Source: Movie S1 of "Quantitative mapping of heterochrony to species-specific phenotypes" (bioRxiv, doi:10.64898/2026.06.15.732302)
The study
The authors compare developmental timing in two fish, medaka (Oryzias latipes) and zebrafish, using single-nucleus RNA sequencing of whole embryos at many ages, and check selected cell types by staining and live imaging.

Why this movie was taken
It records tissue movement in a live medaka embryo at gastrulation stages, to be measured by particle image velocimetry (PIV), which tracks local displacement of image texture between frames. The embryo appears to be the mScarlet-PCNA line named in the methods; PCNA is a nuclear protein, so the bright spots should be nuclei. No treatment is stated beyond dechorionation, anaesthetic (tricaine) and agarose mounting. Images are maximum-intensity Z projections from a spinning disk confocal (10x objective, 22 °C), 10 s apart. Two panels show what looks like the same embryo; they are unlabelled, and the right one may be the version processed for or overlaid with PIV (unsure). Embryo axes are not labelled. The clock runs from 00:00:00 to 00:58:00 (hh:mm:ss). Scale bars 500 µm.

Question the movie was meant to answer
Does the tissue move during this period, and if so, where in the embryo and with what pattern over time?

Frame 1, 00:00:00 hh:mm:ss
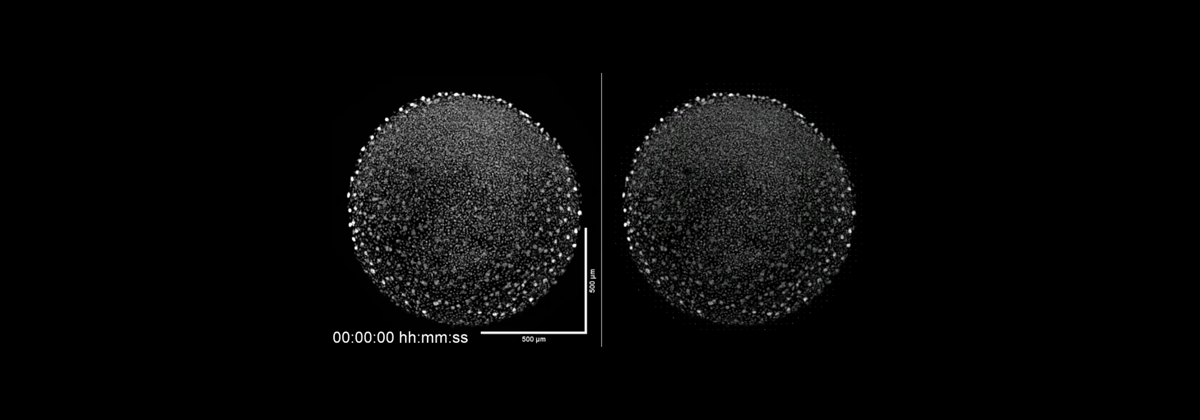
This is a live medaka gastrula, a sheet of cells wrapped around one large yolk. In fish at this stage, deep cells converge and internalise to build the body axis. The enveloping layer (EVL), a thin covering epithelium, spreads vegetally with them, and beneath them the yolk syncytial layer (YSL) helps pull the sheet over the yolk in epiboly. Medaka also has a stellate layer, a network of cells between EVL and YSL, and this movie was made to quantify its rhythmic contractions. Sampling every 10 s should separate such fast movements from slow epiboly and convergence, and PIV will map where each occurs.

PCNA, which loads onto replicating DNA, marks the nuclei here, so cells can be followed but contractile machinery cannot. Small nuclei, probably deep cells, cover nearly the whole visible face, so the blastoderm already spans much of this side. They pack most tightly in one sector, possibly a thickened, converging region such as the forming axis, though surface tilt could contribute. Larger, sparser nuclei scattered across the rest and along the outline are probably EVL, stellate layer or YSL, which the projection superimposes. No blastoderm margin is clear, so neither epiboly stage nor axis orientation is certain. The sheet looks continuous and intact; whether it is moving cannot be judged yet.

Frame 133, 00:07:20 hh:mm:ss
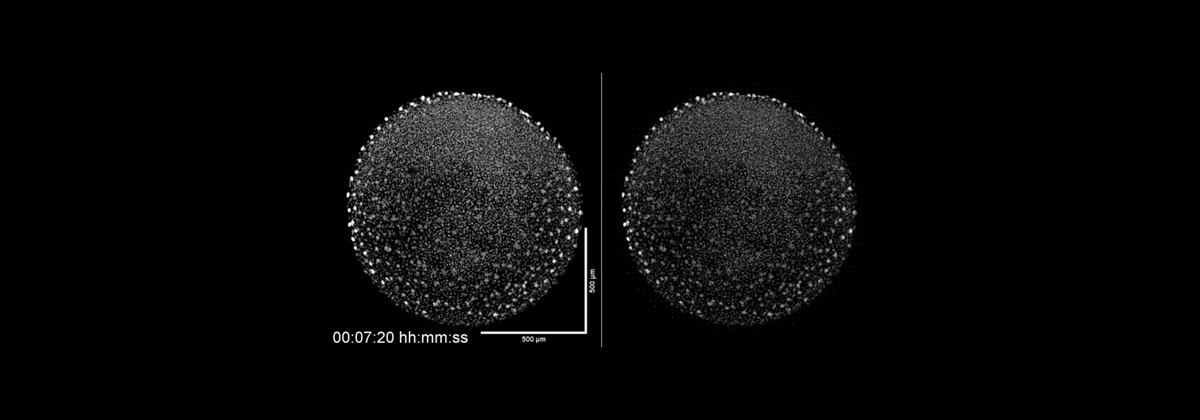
The sheet makes one brief contraction wave, then quiets. At 00:40 tissue begins to move toward a focus near the edge opposite the packed sector, and by 00:50–01:00 cells from several hundred micrometres away are drawn in along a broad line. From 01:10 the line breaks up near the focus, motion becomes strongest on one flank, and tissue behind it turns back toward the packed sector. By 02:20 the vectors have almost vanished, and they stay near zero to 07:20.

The packed sector stays still and the opposite flank moves only weakly, so drift or rotation of the whole embryo is unlikely. An inward pull that travels suggests cells of a surface or stellate layer shortening by actomyosin contraction, one after another; PCNA cannot show which layer drove it.

Recoil is only partial. The most displaced tissue is still about 7–8 µm nearer the starting edge at 02:30, and about 7 µm at 07:20, roughly half or more of its peak excursion, so some of the stretch has not sprung back. Epiboly or convergence makes no obvious progress. One burst cannot establish a rhythm.

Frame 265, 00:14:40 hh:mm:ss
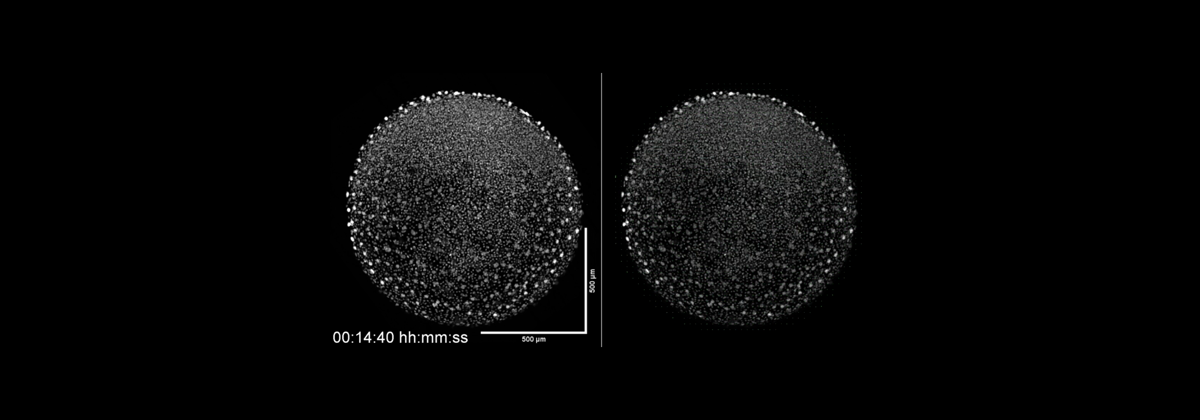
The sheet stays at rest. No contraction occurs anywhere on the visible face between 07:20 and 14:40, even at 10 s sampling, and the large nuclei on the flank that moved earlier hold their positions and spacing. The first burst was therefore an episode rather than the start of continuous flow, and the contractile cells have now been silent for more than twelve minutes. They may be hard to trigger at this stage, or may be firing only on the unseen side.

Slow movement continues beneath this silence. Packed-sector nuclei creep away from the large-nucleus half at about 0.5 µm/min, a few micrometres over the interval, while tissue near the outline creeps outward on most sides. Epiboly spreading could do this, but so could slight flattening of the mounted embryo. The packed sector does not advance over its neighbours, and the small deep-cell nuclei are too crowded to follow one by one.

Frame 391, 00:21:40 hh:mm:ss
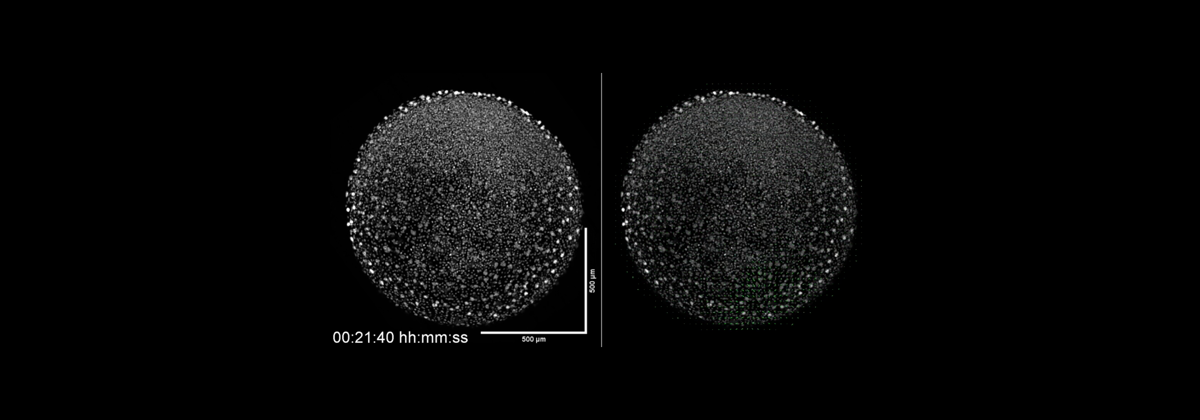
A second contraction starts in the sheet after about 21 minutes of quiet on the visible face. Vectors stay near zero until 21:30, then at 21:40 a coherent patch of displacement covers the large-nucleus region opposite the packed sector, reaching the embryo's edge. The packed sector and the rest of the face remain still, so a local force, not whole-embryo drift, is again the better explanation.

Tissue on the two sides of the patch moves toward a common line near the edge, as expected if cells there are shortening rather than recoiling. The large nuclei there keep nearly the same spacing, so the tissue has so far moved only slightly. Probably a few coupled cells of the surface or stellate layer have begun to shorten, perhaps after a calcium rise, and the pull may spread as a wave.

Recurrence at the same region where the first wave began strengthens the case for episodic contraction. No visible contraction filled the gap, but one interval is not yet a period.

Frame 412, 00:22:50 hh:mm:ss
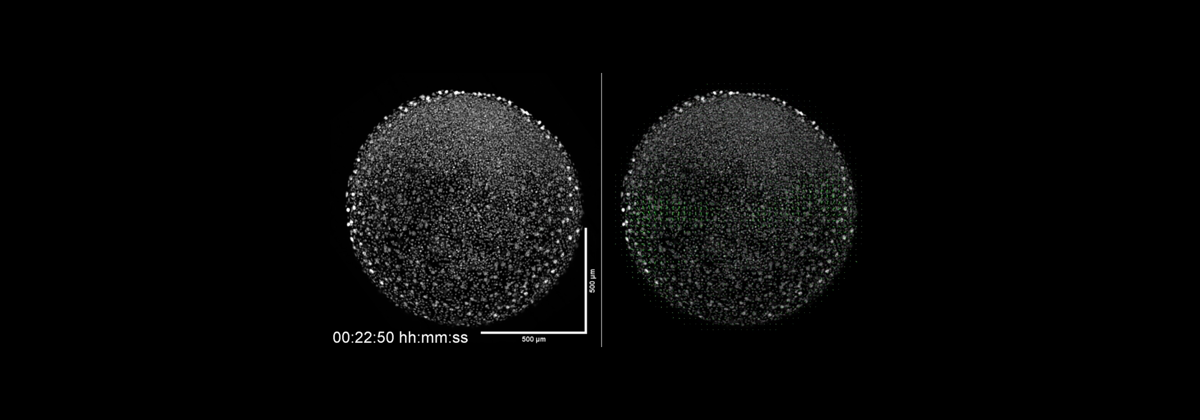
The second movement is a contraction wave that starts locally and spreads. By 21:50 tissue is drawn inward on one focus near the embryo's edge, and ten seconds later the pull reaches much of the large-nucleus half. From 22:10 motion near the focus breaks up while a new convergence line lies closer to the packed sector. At 22:20 the two flanks are in different phases: on one, tissue ahead of the front is still being pulled toward it, while on the other, tissue behind the front already moves back toward the packed sector, probably re-expanding. By 22:50 only two weak flank bands remain, both moving that way.

The line travels roughly 6–8 µm/s, far too fast for cell migration. A relay between coupled contractile cells, by calcium or stretch, is plausible, but PCNA reports neither. The packed sector barely moves; it may be stiffer or lack the contracting layer. The most displaced tissue is still about 8 µm nearer the starting edge at 22:50, so recoil is incomplete, as after the first wave.

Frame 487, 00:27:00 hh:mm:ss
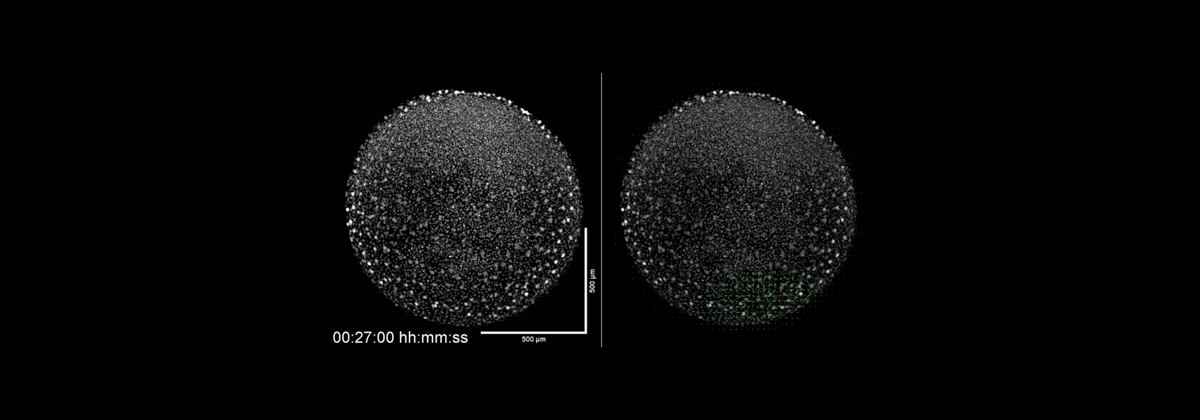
The sheet starts a third contraction after a full rest. The last flank displacement from the second wave is gone by 23:30, so that episode lasted under two minutes, and no contraction follows until 27:00. The large nuclei then hold their spacing without returning fully: the most displaced tissue remains about 7–8 µm nearer the starting edge just before the new event. Part of the deformation is therefore not elastic on this time scale.

By 27:00 a compact patch moves near the edge opposite the packed sector. Tissue on its two sides moves toward a common centre, as expected if cells there shorten and draw in their neighbours. The rest of the face has not yet responded.

The patch lies in the same general region where the first two waves began, the second about five minutes earlier. That suggests a favoured initiation site, perhaps more excitable cells, and shows that the tissue can be triggered again within that time. The preceding gap was about 21 minutes, so the timing is irregular so far.

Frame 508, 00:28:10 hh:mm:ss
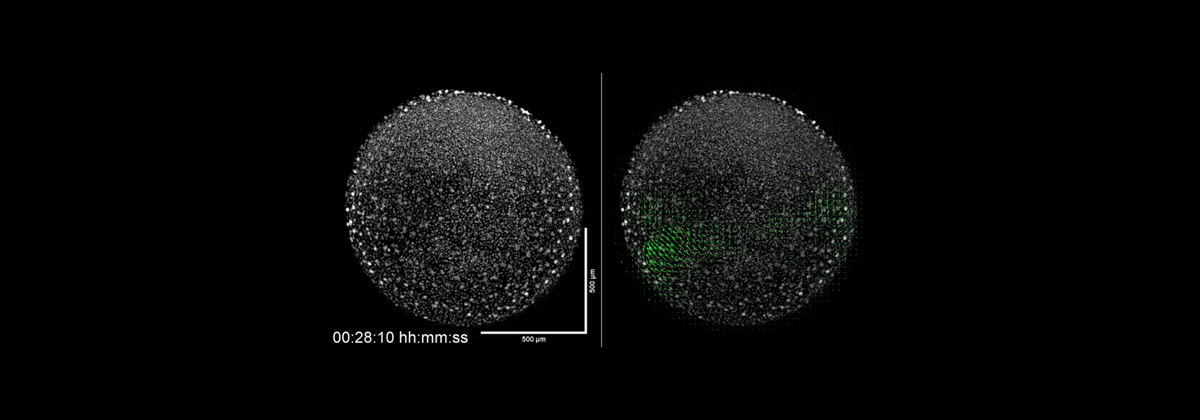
The sheet runs a third full contraction wave, closely repeating the second. By 27:10 tissue is drawn in along lines converging on one focus near the edge opposite the packed sector, as cells there probably shorten and pull in their neighbours. From 27:20 the focus opens into a line that sweeps toward the packed sector, while the pull ahead of it spreads across the large-nucleus half. By 27:40 the strongest motion lies behind part of the line and points toward the packed sector, where the first-contracted tissue is probably re-expanding and being drawn after it. By 28:00 the original focus is nearly quiet, leaving two flank bands, one still strong at 28:10.

The line moves at roughly 5–6 µm/s and fades near the packed sector, which favours a relay between excitable, coupled cells that end or become less responsive there. Tissue near the focus is within about 3 µm of its starting place by 28:10, so recoil is more complete than after the first two waves. The wave begins about five minutes after the previous one, but two similar events do not yet establish a period.

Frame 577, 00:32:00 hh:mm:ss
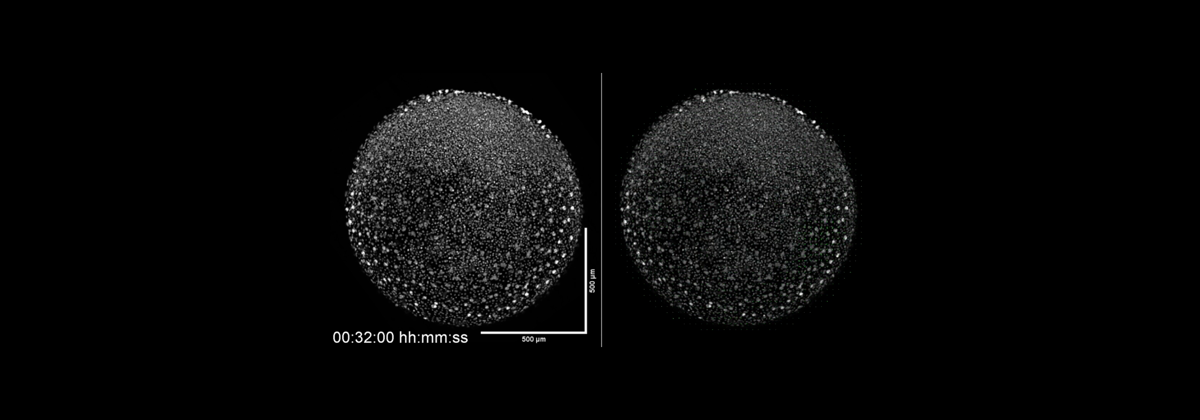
The sheet finishes its third wave and goes back to rest. At 28:40 the strong flank motion has collapsed to a faint band nearer the packed sector, with only a trace on the opposite flank. Either the wave ran a little further along the flank before dying, or the weaker pull already there outlasted it. By 29:20 almost nothing moves, so this wave also lasted little more than two minutes.

The large nuclei then keep their spacing through 31:20, still about 4 µm nearer the starting edge where the pull was strongest, against 7–8 µm after the second wave. Recoil is thus more complete but not total, and the contractile cells are probably recovering before they can fire again. The packed sector does not advance.

At 32:00 very weak vectors appear on the flank across from the one that moved last. They come about five minutes after the third wave began and could mark a fourth starting at a different site, but they are close to background, so this is only a hint.

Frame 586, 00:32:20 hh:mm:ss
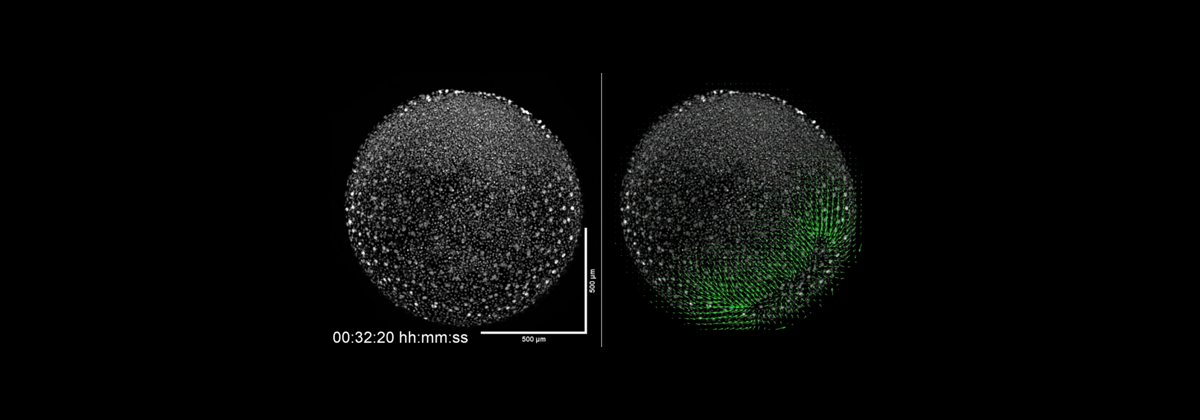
The sheet fires a fourth contraction wave, confirming that the faint vectors at 32:00 were its onset. By 32:10 tissue moves along lines converging on a focus on the flank, with a weaker patch near the edge opposite the packed sector. At 32:20 the two regions are joined by a front almost 500 µm long. Displacement is strong on the side facing the packed sector, probably as shortening cells pull in neighbours, and weak toward the embryo's edge, where foreshortening may hide some motion.

The front formed within about 10 s, too fast to have spread end to end from the flank at the earlier 5–8 µm/s. More likely two sites fired almost together, or a broad wave came over from the unseen side. The initiation site is therefore not fixed, weakening the idea of one pacemaker.

Onsets at about 21:40, 27:00 and 32:00 now suggest a rhythm of roughly five minutes, though two intervals are few. The packed sector again stays still.

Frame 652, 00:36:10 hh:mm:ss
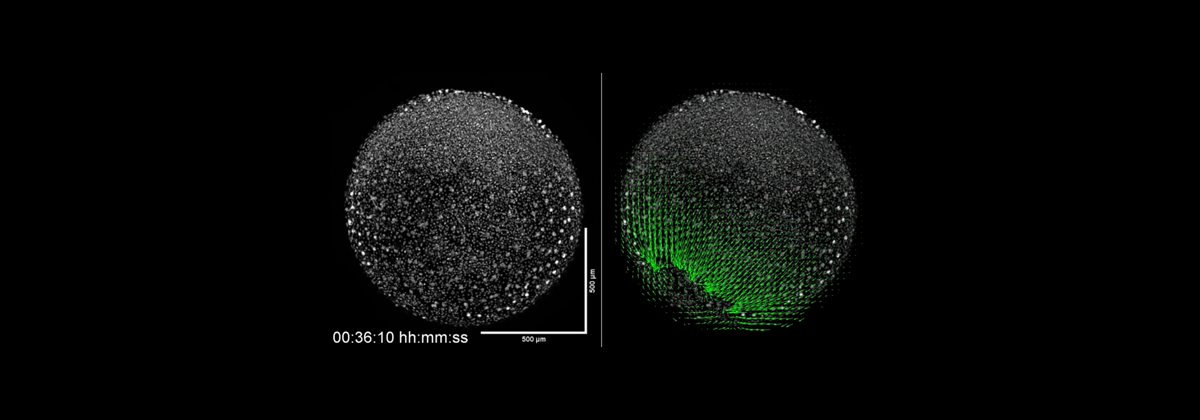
The sheet completes its fourth wave, rests, then fires a fifth from the other side. By 33:00 the fourth front has crossed obliquely from the first flank toward the opposite one, with strong displacement behind it. It advances roughly 250 µm in 40 s, near 6 µm/s, which fits the same cell-to-cell relay. At 33:40 only a faint patch remains on the far flank, and the sheet is at rest from 34:10 to 35:40.

At 35:50 a new focus appears near the edge on that far flank. By 36:10 it is a front about 400 µm long, and tissue across roughly half the face is being drawn toward it. Shortening cells there are probably pulling in tissue from far ahead, again sparing most of the packed sector. Tissue swept at 33:00 moves again about three minutes later, so any refractory period is probably shorter than that, if the same cells contract.

Onset comes only a little under four minutes after the fourth wave. Both site and timing therefore vary, suggesting several possible initiation sites, or waves arriving from the unseen side, rather than a strict five-minute pacemaker.

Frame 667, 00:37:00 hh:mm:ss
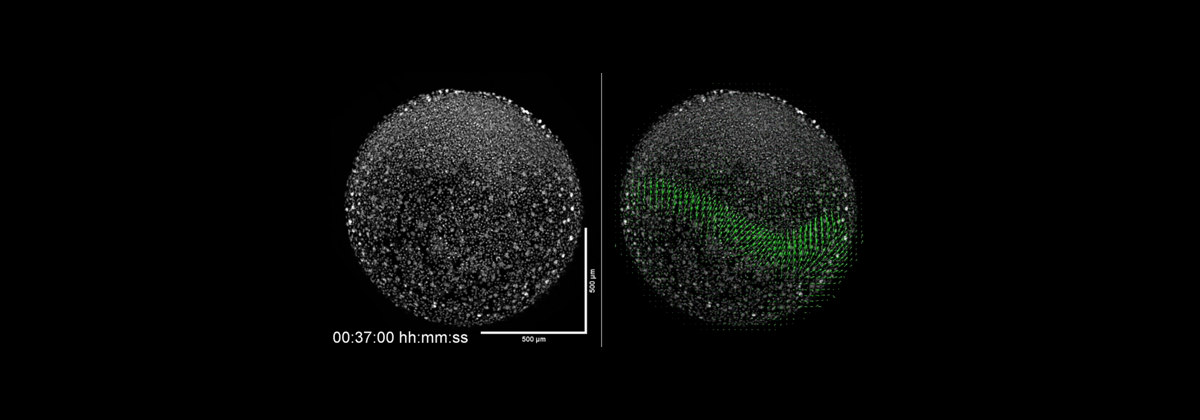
The fifth contraction wave crosses nearly the whole large-nucleus half and now weakens at the edge of the packed sector. At 36:20 a nearly still seam separates the pull ahead from new motion behind, probably where shortening cells meet tissue beginning to re-expand. By 36:40 the front has widened from about 400 µm to nearly 1 mm, followed by a strong band about 200 µm deep.

The front advances at roughly 8 µm/s, so each patch takes some 20–30 s to recoil. By 37:00 the starting region is quiet and its bright nuclei hold their places. The wave does not turn back, as expected if the cells behind it are briefly refractory, and it re-excites tissue crossed by the fourth wave less than four minutes earlier.

The remaining band bends on the flank where the fourth wave began, perhaps because the front arrives later there. Fading at the same border suggests a tissue boundary, with fewer contractile cells or stiffer tissue beyond.

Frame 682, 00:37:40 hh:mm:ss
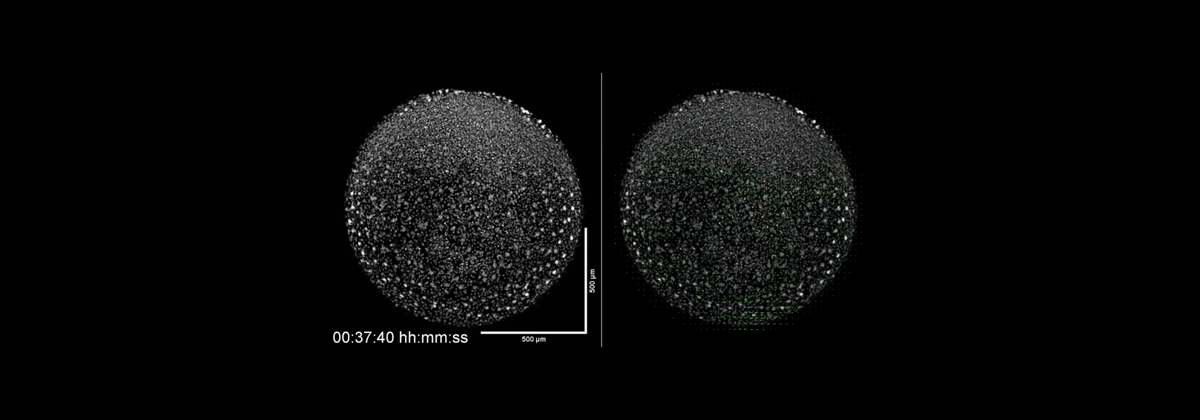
The fifth contraction wave dies out at the border of the packed sector while a small separate movement starts near the edge opposite it. Between 37:00 and 37:30 the remaining band advances another 100–170 µm, roughly 4–6 µm/s, slowing as it weakens. It is already much fainter at 37:20, and only traces remain by 37:40. This gradual fading fits a relay losing force as contractile cells become sparser or the tissue stiffer, better than one hard barrier. The large-nucleus half behind it is quiet, so recoil there is largely finished.

At 37:40 a patch roughly 200 µm across moves parallel to the embryo's edge, in the general region where the second and third waves began. Its vectors run side by side rather than around a focus, so the tissue may be pulled by cells just out of view. It could be a sixth contraction or late recoil after the fifth. If a contraction, it comes only about 110 s after the fifth began, further against a strict five-minute pacemaker.

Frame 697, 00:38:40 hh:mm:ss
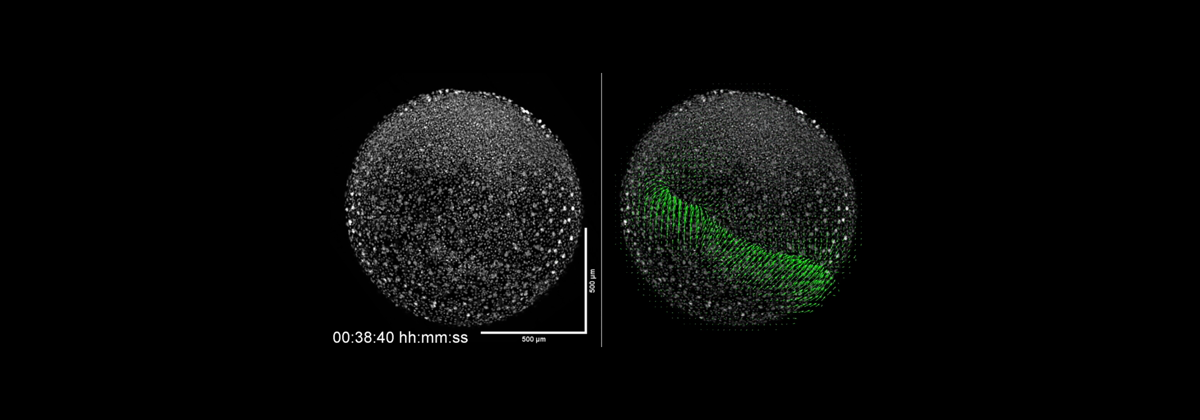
The sheet fires a sixth contraction wave, so the patch at 37:40 was its onset rather than late recoil. By 38:00 a front roughly 700 µm long runs obliquely near the edge opposite the packed sector, with strong displacement ahead and little behind, probably because shortening cells drag in tissue that has not yet contracted. So long a front within 20 s suggests that the wave came over from the unseen side or that several sites fired almost together.

Motion reorganises across a seam at 38:20, and by 38:30 the strong band lies behind the front, as expected if contracted tissue is re-expanding. By 38:40 the front exceeds 900 µm and still moves strongly, having advanced at roughly 6 µm/s on average, while the starting region is quiet.

This wave re-excites tissue crossed by the fifth only about two minutes earlier, so the refractory period is probably shorter than that. The roughly 110 s between onsets argues clearly against a fixed five-minute rhythm.

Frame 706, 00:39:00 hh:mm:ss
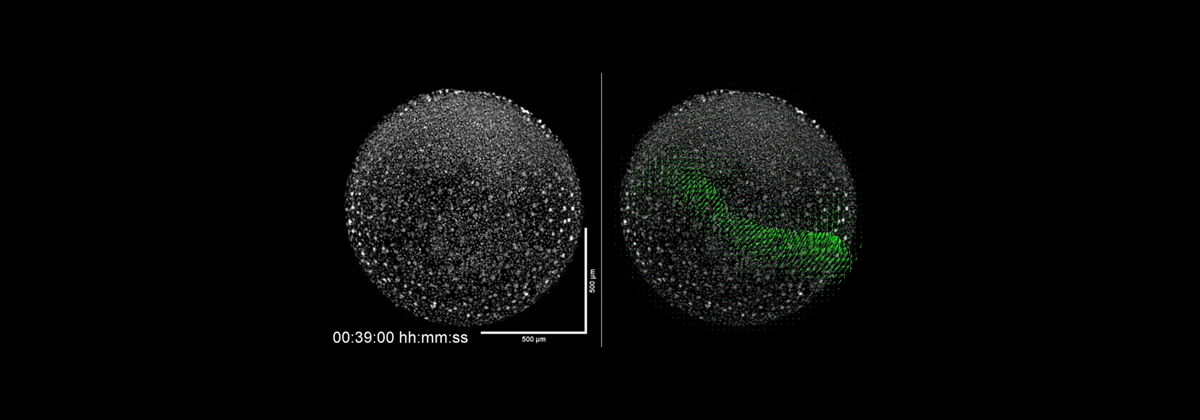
The sixth contraction wave keeps crossing the large-nucleus half and reaches the packed sector's border on one side first. Between 38:40 and 39:00 the front advances about 100–145 µm nearly everywhere, roughly 5–7 µm/s, in the centre as well as on the still strongly moving flank. That even speed fits a relay through contractile cells that are similarly coupled and excitable across the face.

The line started obliquely, so its leading arm gets to the border while the other flank still has far to go. That arm loses force there, and the band nearest the packed sector thins, repeating the earlier fading at this border. The bend now seen near mid-face therefore mostly reflects the slanted start and this early loss, rather than slower cells in the middle.

Weak vectors ahead of the strong flank show that shortening cells there are already pulling unexcited tissue toward the front. Behind the band the sheet is quiet again, so recoil takes only tens of seconds, and no new front follows.

